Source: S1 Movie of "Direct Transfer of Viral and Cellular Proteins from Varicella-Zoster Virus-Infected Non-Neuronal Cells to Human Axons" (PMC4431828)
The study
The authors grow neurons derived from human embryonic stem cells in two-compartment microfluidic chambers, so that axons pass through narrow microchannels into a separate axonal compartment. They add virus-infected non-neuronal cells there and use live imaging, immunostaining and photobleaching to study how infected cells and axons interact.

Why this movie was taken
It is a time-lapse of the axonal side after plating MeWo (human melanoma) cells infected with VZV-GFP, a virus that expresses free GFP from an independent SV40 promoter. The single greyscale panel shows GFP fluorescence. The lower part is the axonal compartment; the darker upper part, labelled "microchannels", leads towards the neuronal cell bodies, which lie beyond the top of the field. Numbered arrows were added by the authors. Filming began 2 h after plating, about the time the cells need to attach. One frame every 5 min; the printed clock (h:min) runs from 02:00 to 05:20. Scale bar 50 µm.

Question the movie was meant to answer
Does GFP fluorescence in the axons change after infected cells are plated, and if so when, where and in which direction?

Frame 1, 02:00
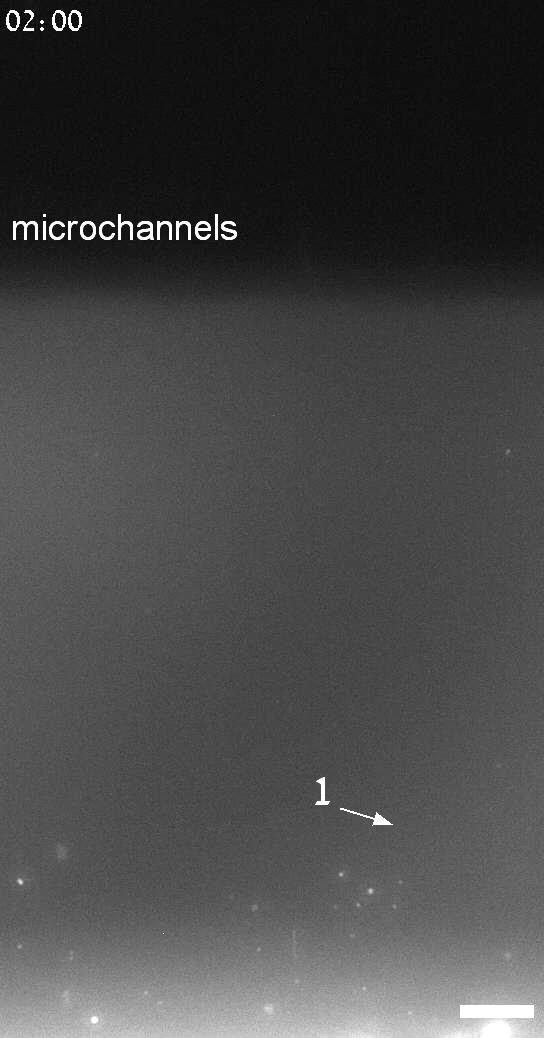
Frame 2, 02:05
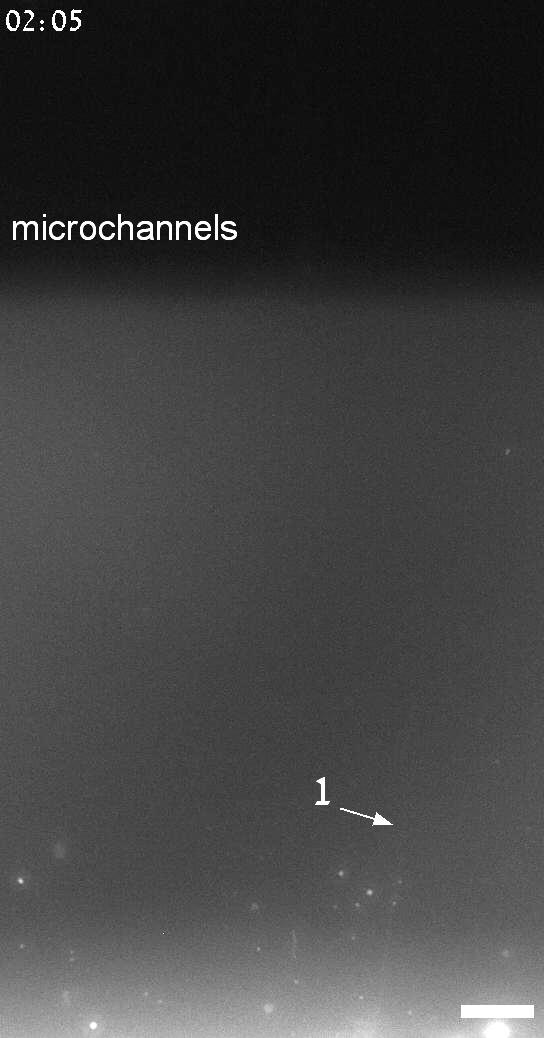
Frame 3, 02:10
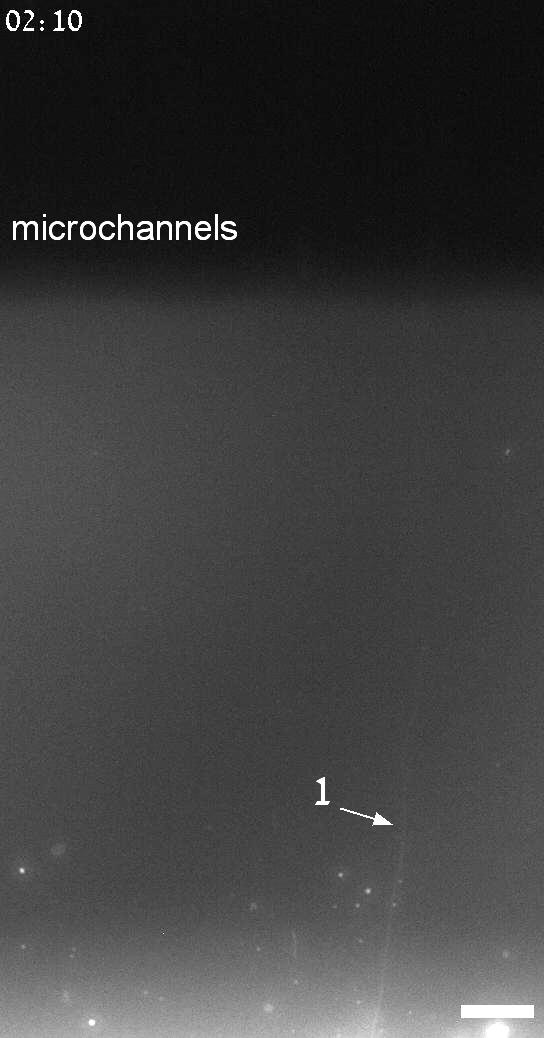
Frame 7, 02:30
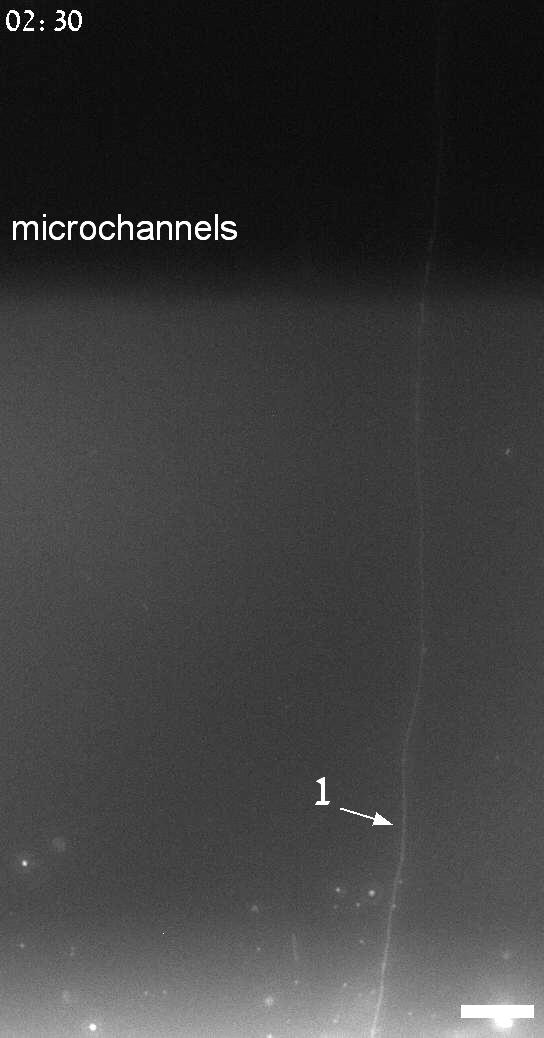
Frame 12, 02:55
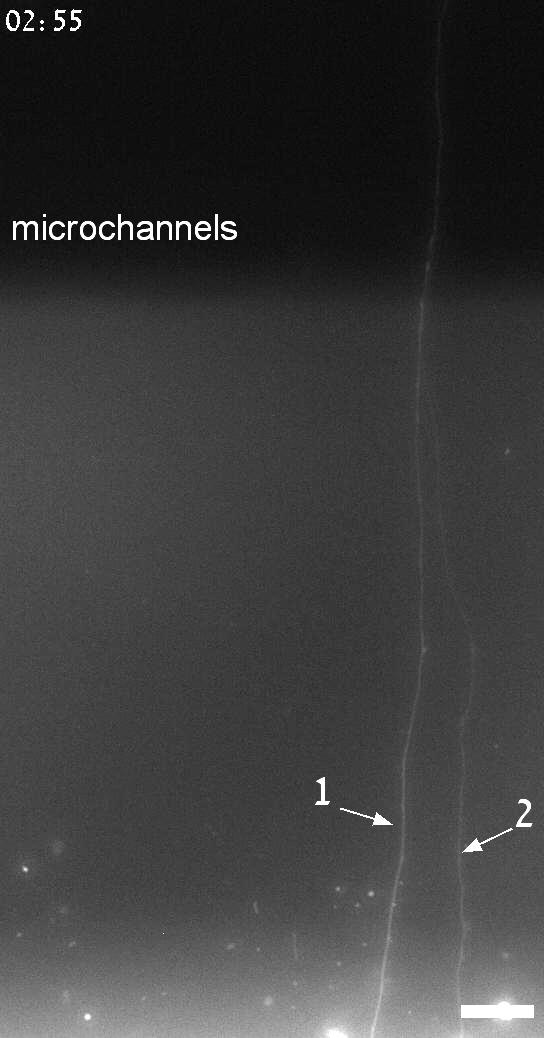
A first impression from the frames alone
First GFP front in axon 1 advances almost linearly and outruns free diffusion. Seen: nothing is detectable at 02:00. The faint front reaches about 200-250 µm at 02:05, about 450 µm at 02:10 and about 700 µm (top of field) by 02:15. That is close to equal steps, roughly 0.8 µm/s, where diffusion should slow with the square root of time. The donor contact is out of view, so the true path is longer. Established: soluble GFP diffusing at tens of µm²/s should give only a few percent of source level this far away in 15 min. Inference: cytoplasm may be pushed through a new fusion pore by a pressure or volume difference between a rounded infected cell and a thin axon. The speed is also near fast retrograde transport, so motor-driven drag or GFP in small carriers is possible, though the smooth profile argues against discrete carriers. The visible front depends on detection threshold, so entry below detection before 02:05 could mimic this.

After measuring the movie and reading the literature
Protein fills fused axons faster than measured diffusion
In three of four nerve fibres filmed, green protein from virus-infected cells spread up the fibre faster than the diffusion rate the authors measured allows; whether the cell contents are being pushed along or the protein simply diffuses faster than measured is not settled.

What cannot be decided comes first: this movie does not show why the protein moves so fast. Separating flow from fast diffusion needs frames seconds apart and tracers of two sizes.

When a VZV-infected melanoma cell joins an axon, green protein from the cell spreads towards the neuron. The authors call this diffusion. The first reader suspected it was too fast.

The fast spread is real. On axon 1, weak signal reaches about 200 µm from the bottom edge 4 min after filming began, 540 µm at 10 min and 680 µm at 16 min. But it is a gradient that brightens everywhere, not a sharp front, and its straight-line look proves nothing, because a square-root law and diffusion from a filling source look the same. There may be faint signal already at 02:00.

The main test took the brightness at the bottom of each axon as the input. With the authors' 14 µm²/s, almost nothing should reach the middle of axon 1 by 02:15, yet it is clearly there. In three of three axons tested this way, 14 and the authors' cell value of 27 fit worse than a higher value; apparent coefficients are mostly 80-280. Axon 4, traced only roughly, rose slowly and gives no support, so the count is three of four axons in one movie. The size of the effect depends on gain: assuming equal brightness scaling lowers the estimate to 27-60 for axons 1 and 2, with poor fits.

Two causes remain. Retrograde bulk flow of very roughly 0.3-1.3 µm/s greatly improves the slow-diffusion fits, would be nearly invisible to FRAP over ten micrometres (inference), and needs pressures a melanoma cell can hold. But unusually fast diffusion alone fits as well or better in most settings. Entry is also size-dependent: at 2 h, GFP fills axons while three viral fusion proteins do not, and ORF66-RFP follows hours after GFP. Pure flow should carry them together. Motor transport is also possible. I therefore put bulk flow at 37%, only just ahead of diffusion alone.

The paper reports rapid filling but as 'tens of microns', and in the text read it does not compare the movie with its own coefficient. Work on other virus-fused neurons describes dye passage as diffusion. What is left as new is the mismatch: three of four axons fill faster than the published coefficient allows.

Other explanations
1) Diffusion alone, with axonal D underestimated by FRAP or atypical here (about 35%). For: high D fits as well as or better than drift in most settings; FRAP model misses the first points (Fig 7D); one setting for axon 2 allows D down to 29; equal-gain fits lower D to 27-60 in axon 1 and 40-60 in axon 2, though poorly (misfit 5-13). Against: most free-gain fits need 80-280, at or above GFP in water (about 90, established).

2) Motor-driven drag or carriers (about 10%). For: dynein-like speed. Against: smooth profile. Frames 5 min apart cannot exclude it.

3) Threshold, glare, gain differences or earlier hidden entry (about 13%). For: weak 02:00 signal; apparent D depends strongly on assumed gain. Against: higher bins as input give similar results for axon 1, and axons 2 and 3 start from measured dark baselines; constant low input for 2 h does not rescue D=14 or 27 on axon 1 with free gain.

4) Entry at several points (about 5%). For: axon 3 brightens nearly together over 400 µm. Against: no infected cells seen along the axons; bottom brightest at onset.

5) Local translation or anterograde filling: excluded by the authors' cycloheximide result and direction.

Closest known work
Nearest: PMC4431828 (source, opened). Same: rapid retrograde filling after presumed fusion, and measured D. Left as new: the movie's filling in 3 of 4 axons is too fast for that D.

PMC2763221 (PRV fusion pores, passages read): dyes and dextrans pass between infected neurons; no axonal front or speed in the passages read.

PMC10246911 (virus-fused neurons, passages read): Kaede crosses fusion bridges, called diffusion; no flow analysis in the passages read.

PMC13008352 (pressure gradients in cells, passages read): flow over microns, M2 melanoma about 400 Pa; no fusion or axons in the passages read.

PMC8896832 (dynein-driven bulk cytoplasm transport, Drosophila, abstract only): different system.

The ten searches allowed returned no measurement of cytosol flow along an axon after fusion; a limited search.

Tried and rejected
Linearity as proof of advection: rejected.
Drift as a better model than high D: not established; high D equals or beats it in most early fits and in free-gain long fits, while late-scaled long fits favour drift in axons 2 and 3 only.
Equal gain: poor fits for every model, lower D for axons 1 and 2.
First drift scan used an upwind scheme with numerical diffusion; repeated with a central scheme.
Axon 4: trace unreliable, slow rise, no support.
S2 as control: unusable.
Last literature search, for independent axonal GFP diffusion values: refused, limit reached.

